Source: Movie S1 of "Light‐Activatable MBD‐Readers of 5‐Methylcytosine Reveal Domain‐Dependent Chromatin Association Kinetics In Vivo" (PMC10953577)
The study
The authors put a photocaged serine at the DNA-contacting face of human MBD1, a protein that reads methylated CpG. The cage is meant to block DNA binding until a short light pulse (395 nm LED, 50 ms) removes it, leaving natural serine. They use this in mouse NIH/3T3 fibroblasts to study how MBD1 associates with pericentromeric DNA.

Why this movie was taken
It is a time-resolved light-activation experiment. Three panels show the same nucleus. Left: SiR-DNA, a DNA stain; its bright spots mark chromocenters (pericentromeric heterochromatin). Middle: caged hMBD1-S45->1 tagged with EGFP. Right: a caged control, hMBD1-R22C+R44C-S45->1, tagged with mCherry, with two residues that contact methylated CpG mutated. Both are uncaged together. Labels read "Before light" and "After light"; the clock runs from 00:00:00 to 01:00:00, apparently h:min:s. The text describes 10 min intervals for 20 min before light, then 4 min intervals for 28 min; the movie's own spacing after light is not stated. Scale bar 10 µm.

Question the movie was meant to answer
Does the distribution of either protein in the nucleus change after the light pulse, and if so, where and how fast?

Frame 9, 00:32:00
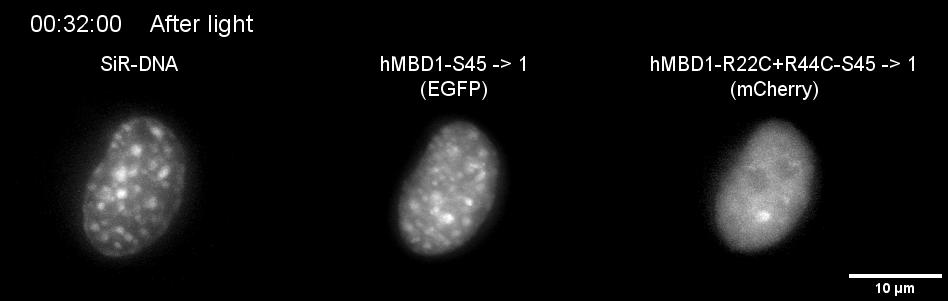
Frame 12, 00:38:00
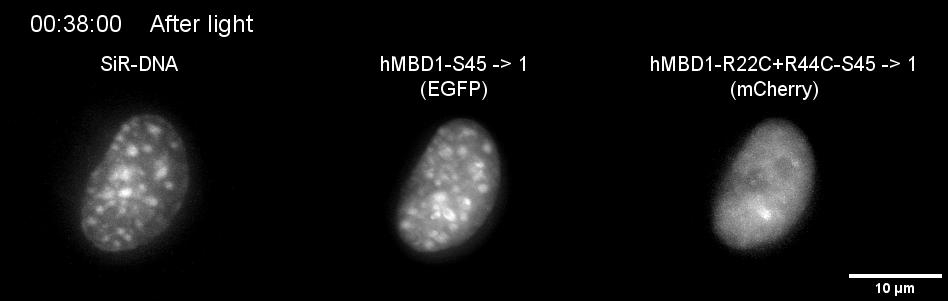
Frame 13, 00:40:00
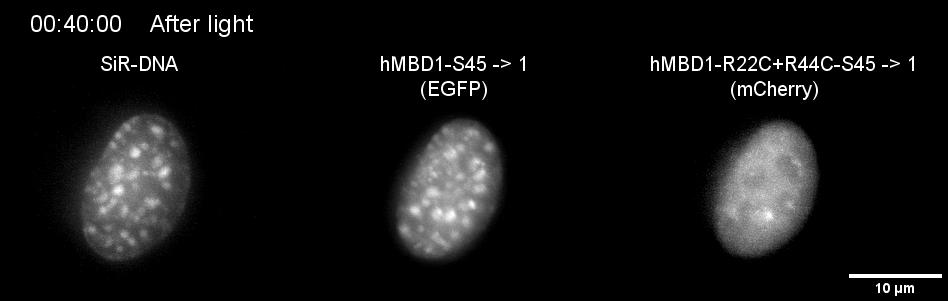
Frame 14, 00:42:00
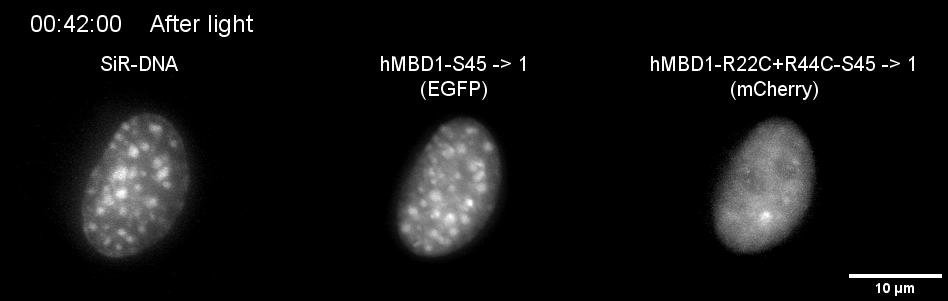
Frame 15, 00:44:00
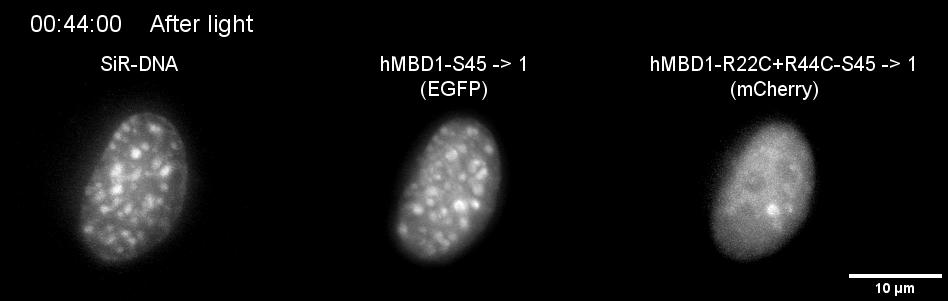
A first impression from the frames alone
Chromocenters differ in reader occupancy, and DNA-stain brightness does not predict it. Seen: many small or dim chromocenters at the lower pole and far side become clear EGFP spots, while the bright central SiR-DNA cluster is only moderately enriched and does not catch up by 60 min. Crowding of chromocenters along the flank at 54-56 min does not give matching EGFP brightness. Inference: chromocenters of one nucleus may differ in accessible methyl-CpG, compaction or prior occupancy by endogenous readers, a heterogeneity that DNA stain alone hides.

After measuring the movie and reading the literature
DNA spot brightness only partly predicts reader brightness
In one mouse nucleus a switched-on DNA-methylation reader clearly gained at 21 of 30 DNA-dense spots and not at one bright spot beside a nucleolus, but much of the unevenness was already present before the switch and in a non-binding control, so real biological differences between spots are not shown.

What cannot be tested comes first: this is one nucleus in a flattened movie, with no other movie, no z-stack and no readout of methylation, histone marks or native readers. Why chromocenters differ is therefore inference.

What is seen: after light, the MBD1 reader gains EGFP contrast by more than 0.1 at 21 of 30 DNA-dense foci, and by 0.05 or less at 6. Chromocenters keep their EGFP rank through the late frames (rho 0.96), so the unevenness is stable.

The stain does predict the reader, moderately. With a 3-degree rotation between panels removed, peaks correlate at rho 0.63 and local contrasts at 0.52. In the first reader's favour, peak stain says nothing about EGFP contrast (rho 0.02). The bright left-centre cluster is not one thing: 6 of the 8 brightest foci gain clearly, including the brightest, while (63,96) is weak and (66,113) does not gain. Lower-pole foci do not differ in EGFP contrast, and their higher ratio to DNA is not significant (p=0.057). The flank crowding at 52-58 min without matching EGFP is real in the pixels, but the mCherry control does the same.

Much of the spread looks regional. The EGFP/DNA ratio before light, when the reader is caged, already predicts the late ratio (rho 0.68), and so does the mCherry/DNA ratio (0.70). Neither reflects uncaged binding, though they share the DNA term. Widefield stacks flattened by maximum projection, with different haze per channel, would give this.

Against my reading: an earlier argument, that foci follow their surrounding ring, failed its null, since random non-chromocenter points do the same (0.93 vs 0.87). The mCherry control is not a pure volume marker, because the paper shows a slight rise at chromocenters. And (66,113) has ordinary DNA contrast and mCherry yet no gain. At -2.2 SD, however, a lowest value of 30 this extreme is not rare, and pre-light EGFP there may hide a small gain.

The paper shows this nucleus in Figure 3a, plots averages over chromocenters and foci numbers per cell, and normalizes to mean nucleoplasm. I found no single-focus comparison there. The nearest opened work outside it, a live MBD1-MBD probe, reports colocalisation with DNA puncta; methylation-specific FISH could test the outlier. What is left is one unloaded focus in one nucleus, and a caution against reading reader per DNA from projected panels.

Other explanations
(a) Real differences in accessible methyl-CpG, compaction or endogenous-reader occupancy: about 15%. For: 1 of 30 foci, (66,113), has clear SiR contrast and no gain. Against: 6 of the 8 brightest foci gain; nothing molecular measured; n=1 nucleus.
(b) Poor foci are DNA-dense but not ordinary chromocenters (perinucleolar or fold heterochromatin, overlap in depth): about 20%, for those foci only. For: beside an mCherry dip (72,103) and a crowded flank. Against: (65,144) beside the other dip gains 0.35.
(c) Slow rather than low binding: not supported. 24 foci with measurable gain reach a median 48% of plateau at 30-36 min (IQR 42-58), unrelated to SiR brightness (rho -0.15, p=0.49); untestable at (66,113), which has no rise.
(d) Pre-light EGFP signal masking gain: possible at (66,113) (about 0.10 before) and (110,116); EGFP contrast correlates with pre-light contrast (rho 0.37, p=0.04).
(e) Misregistration alone: rejected, the poor focus persists after rotation correction. Camera noise or clipping: not supported.

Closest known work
Nearest: PMC10953577 (source, opened): same data, mean kinetics; what is left is the comparison of single foci.
PMC4050349 (MethylRO, passages opened): live mCherry-MBD of human MBD1 colocalises with Hoechst puncta; no per-focus reader/DNA ratio in passages read.
PMC3799461 (MeFISH, passages opened): methylation-specific FISH on mouse satellites with DAPI, quantified per nucleus; would test 5mC per focus.
PMC11079052 (passages opened): MeCP2 foci persist when heterochromatin organisation is disrupted; per-cell comparison, other reader.
PMC8699862 (passages opened): mouse pericentromeric satellite in meiosis; no reader.
Searches showed no per-chromocenter MBD1/DNA study; only titles and openings were seen, so this is weak. Unequal satellite arrays among mouse chromosomes are general knowledge, not checked.

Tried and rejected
First run failed. Translation-only registration left a position-dependent shift, replaced by a fit with rotation. Gains with free EGFP peak search were distorted by pre-light foci; replaced by DNA-fixed positions. A subset without pre-light EGFP kept only 5 foci and showed no relation (rho -0.20, p=0.75); too few to use. Focus-versus-ring correlation, my earlier main argument, failed its null and is withdrawn as evidence. Perinucleolar position as a rule rejected: (65,144) gains. Other nuclei in the supplement were not measured: printed panels too small.

